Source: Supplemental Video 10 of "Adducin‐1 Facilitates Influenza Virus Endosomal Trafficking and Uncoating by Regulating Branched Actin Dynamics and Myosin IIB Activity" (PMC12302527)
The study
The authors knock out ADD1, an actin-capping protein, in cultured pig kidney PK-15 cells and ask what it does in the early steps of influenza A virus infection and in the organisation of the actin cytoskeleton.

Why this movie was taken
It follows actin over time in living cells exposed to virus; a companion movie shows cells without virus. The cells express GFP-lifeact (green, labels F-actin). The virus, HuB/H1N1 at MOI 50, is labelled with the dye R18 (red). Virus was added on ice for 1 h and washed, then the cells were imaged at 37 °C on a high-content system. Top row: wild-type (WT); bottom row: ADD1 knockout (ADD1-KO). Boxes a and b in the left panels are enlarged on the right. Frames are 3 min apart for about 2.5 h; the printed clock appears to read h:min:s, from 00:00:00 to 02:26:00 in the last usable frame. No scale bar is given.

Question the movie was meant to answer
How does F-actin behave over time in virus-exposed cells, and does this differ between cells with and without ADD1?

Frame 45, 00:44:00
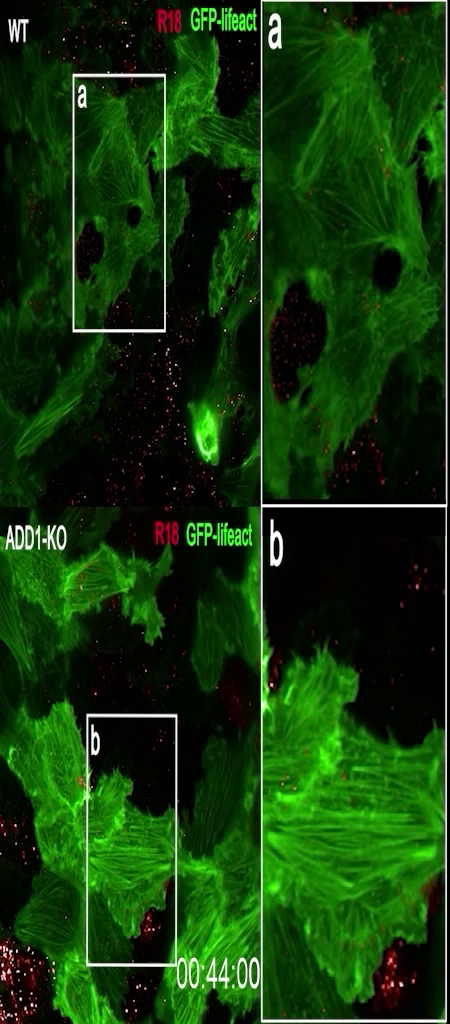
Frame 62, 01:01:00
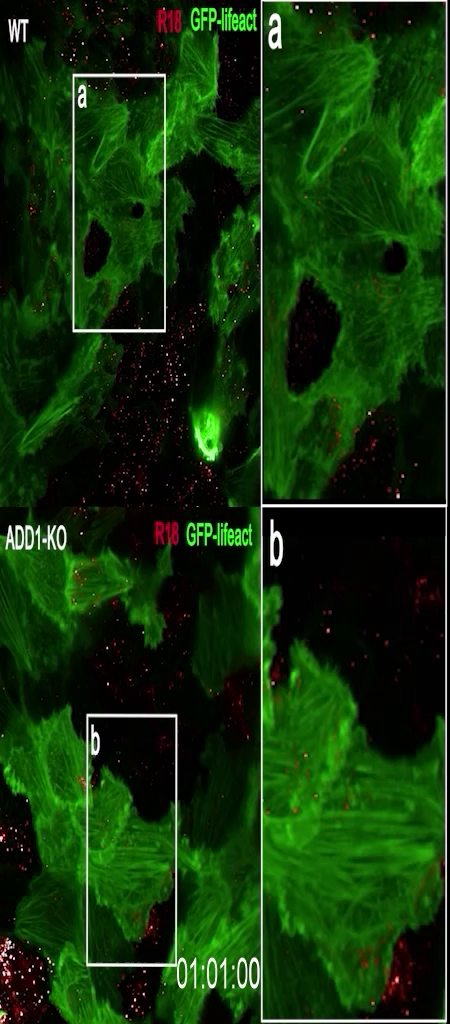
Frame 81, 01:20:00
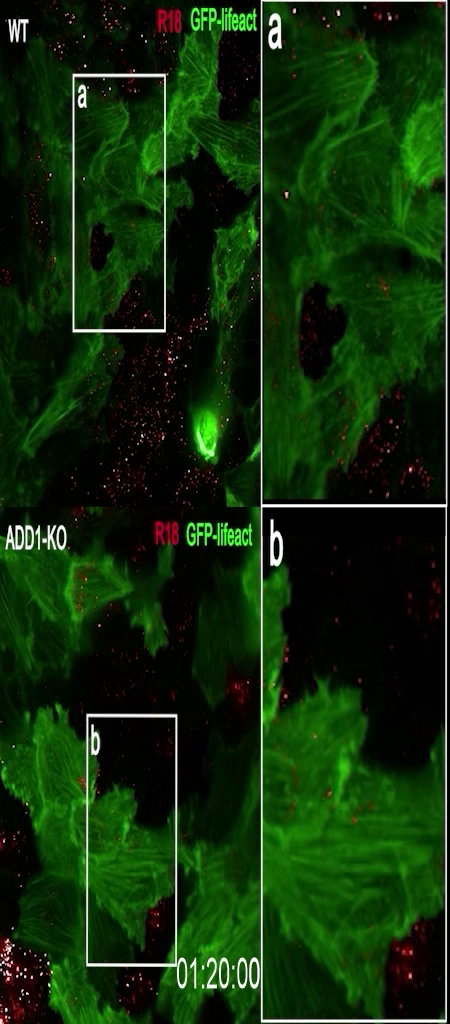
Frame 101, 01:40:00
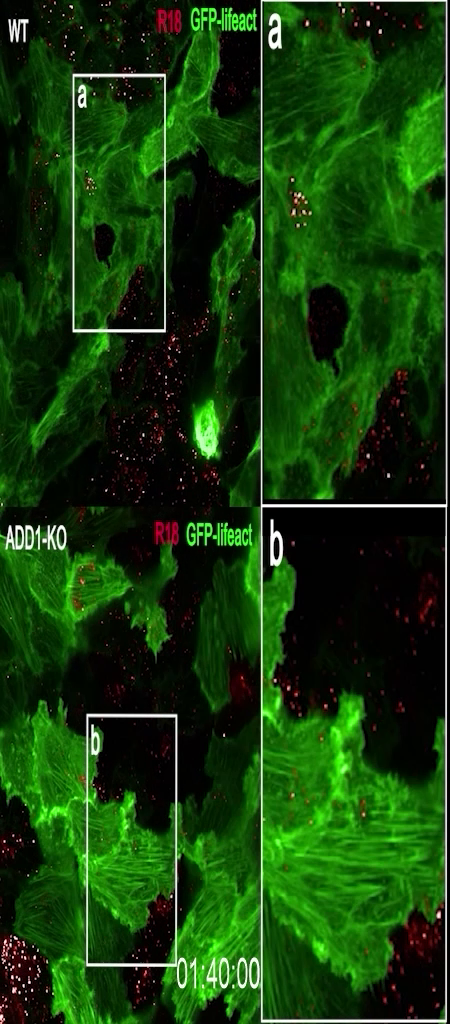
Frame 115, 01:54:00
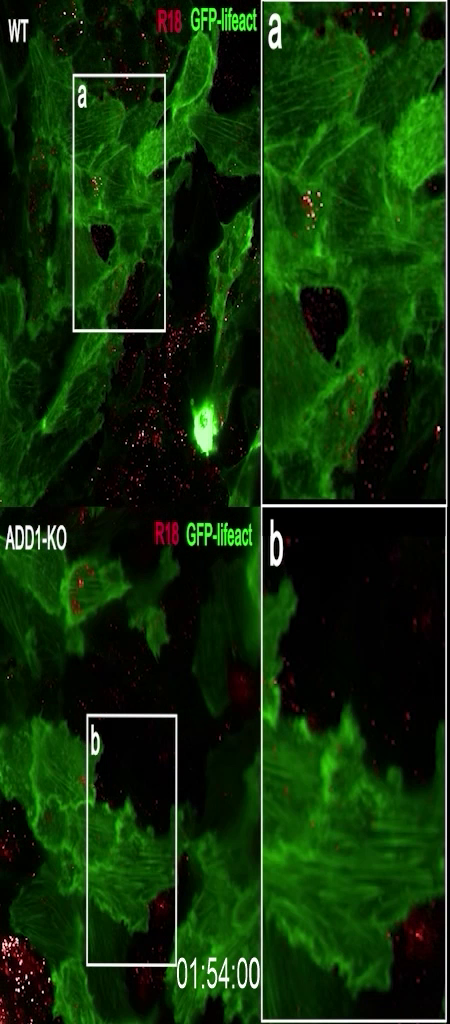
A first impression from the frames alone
R18 puncta stay at one spot in the KO cell for over an hour, and stress fibres later break up there. Seen: one or a few R18 puncta recur at nearly the same place on the main-cell side of the seam in sampled frames from about 41 min, when the fibres there are still ordered. From about 95 to 112 min the fibres around that place give way to mottled actin, and by 125 to 137 min R18 puncta sit among short bundles and actin spots. Notes 6 to 8 treat fibre loss and later R18 clustering separately, so this order of events is new. Inference: retained or endosomal virus could sit in a perinuclear zone where fibres turn over, the virus could locally alter actin, or the neighbouring lobe could cause the fibre loss while the overlap is coincidental. One site cannot separate these. R18 does not prove that the puncta are inside the cell.

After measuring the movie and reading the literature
Virus dye spots sit where fibres break
At one place in one cell lacking adducin-1, virus-dye spots stayed for about an hour and actin cables parted there soon after they arrived, but elsewhere in the same view dye spots did not foretell cable loss, so the spots cannot be said to have caused it.

The test that a causal claim most needs came out against it. Away from the chosen site, virus-dye spots in the same box do not precede fibre loss: 28 of 60 spot-visits lose more order than matched places nearby, about chance. What remains is one site in one ADD1-knockout cell.

At that site the sight is real. The movie holds 52 distinct images, about 3 min apart. A red spot lies within 8 pixels of one place in 21 of 23 of them from frame 75 to 138, just over an hour. The spots seen at 41-61 min were elsewhere and shifted toward it, so residence starts later than first claimed. Drift does not explain it, but several spots share the place and one resident particle is not shown. Ordered fibres at the site are lost between about frames 80 and 100, even with red spots masked, and loss is earliest there and later with distance. Puncta arrived 10-20 min before.

The wider map speaks against a special role. Order goes first along the free edge and the lobe seam, from frames 36-65, and the loss reaches the site at 81-90. Seven early-loss notches exist; this one has the smallest peak score and four are R18-poor. A virus-free knockout box in Video 9 also loses fibres, though less: 27% against 39% of ordered area. With looser, box-wide controls R18 spots did precede loss, 66 of 96, but that held backward in time too and vanished with local controls. Site visits do lose more than box-wide controls, 14 of 16, yet these are repeats of one place. A second knockout cell gains an R18 cluster where horizontal order falls, while fibres still run through it: a hint, not a repeat.

My explanation, at about 75%, is coincidence: fibres are dismantled from edge and seam, and R18 compartments gather in an inner zone that this front crosses. What drives the front, where the nucleus lies, and whether the dye is inside the cell are untested.

In the passages and in Figures 3, 5 and 6 the paper reports virus trapped on actin over minutes, not this sequence; Fig. S6a could not be opened. The nearest outside result is local cortical actin change under single influenza virions. This is a modest single-site description.

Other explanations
A. R18-carrying compartments locally break fibres (about 8%). For: residence from f64-75 precedes loss at f81-90 and loss is centred there; site visits (16) show no comparable backward trend, rank 0.61; in the upper KO cell horizontal order at the R18 peak falls 0.72 to 0.24 from f58 to f79 while 28 px away it stays 0.74-0.77. Against: chance level at other spots; WT box a also at chance, 51 of 89, rank 0.47; R18 maps shifted 6-10 frames earlier or later in the file still pick out the site with similar or smaller losses in 3 of 4 shifts (8-15 visits; the fourth had 1), so timing is not specific; in the upper cell orientation-free order falls only 0.73 to 0.53 and recovers to 0.60-0.62, and fibres run through the cluster; the left-lobe R18 area at (293,758) keeps order 0.72 to f101, falling to 0.24 only by f136.
B. Fibres thin first and puncta settle in the gap (about 12%). For: order had drifted to 0.7-0.8 by f62-70. Against: a narrower, red-masked window still gives 0.83-0.86 at f70-80.
C. Artefact (about 5%). Drift and red bleed-through are tested and rejected; a spot on another plane or cell cannot be excluded without z data.

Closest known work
PMC12302527 (source, opened in passages) is nearest: same cells, KO virus retained on F-actin over minutes. PMC12032206 (opened in passages): immobilised influenza virions locally redistribute cortical actin in live cells; surface and nanoscale, no stress fibres, no ADD1 KO. PMC6756789 (opened in passages): actin and myosin II form perijunctional bundles at new MDCK contacts; near the seam explanation, no virus. PMC9440001, PMC4433183 (abstracts only): adducin loss disturbs endothelial junctions. PMC4714978 (abstract only): stress-fibre assembly and turnover. Left as new: one site where hour-scale R18 residence precedes local fibre loss, as a description only.

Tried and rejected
Residence from 41 min: rejected. Drift: rejected. Bleed-through: rejected by masking. R18 as a general predictor of fibre loss: present with loose controls (66 of 96), gone with local matched controls (28 of 60). Unique early loss at the site: not supported. Automatic cluster centre that fell on the printed label: discarded, redone. WT cluster point: uninformative, order already 0.3-0.55. Dark-hole ratio: swung with focus, not used. Could not be run: nuclear, membrane and endosome labels, z-stacks, raw channels, and further KO seams with and without virus.

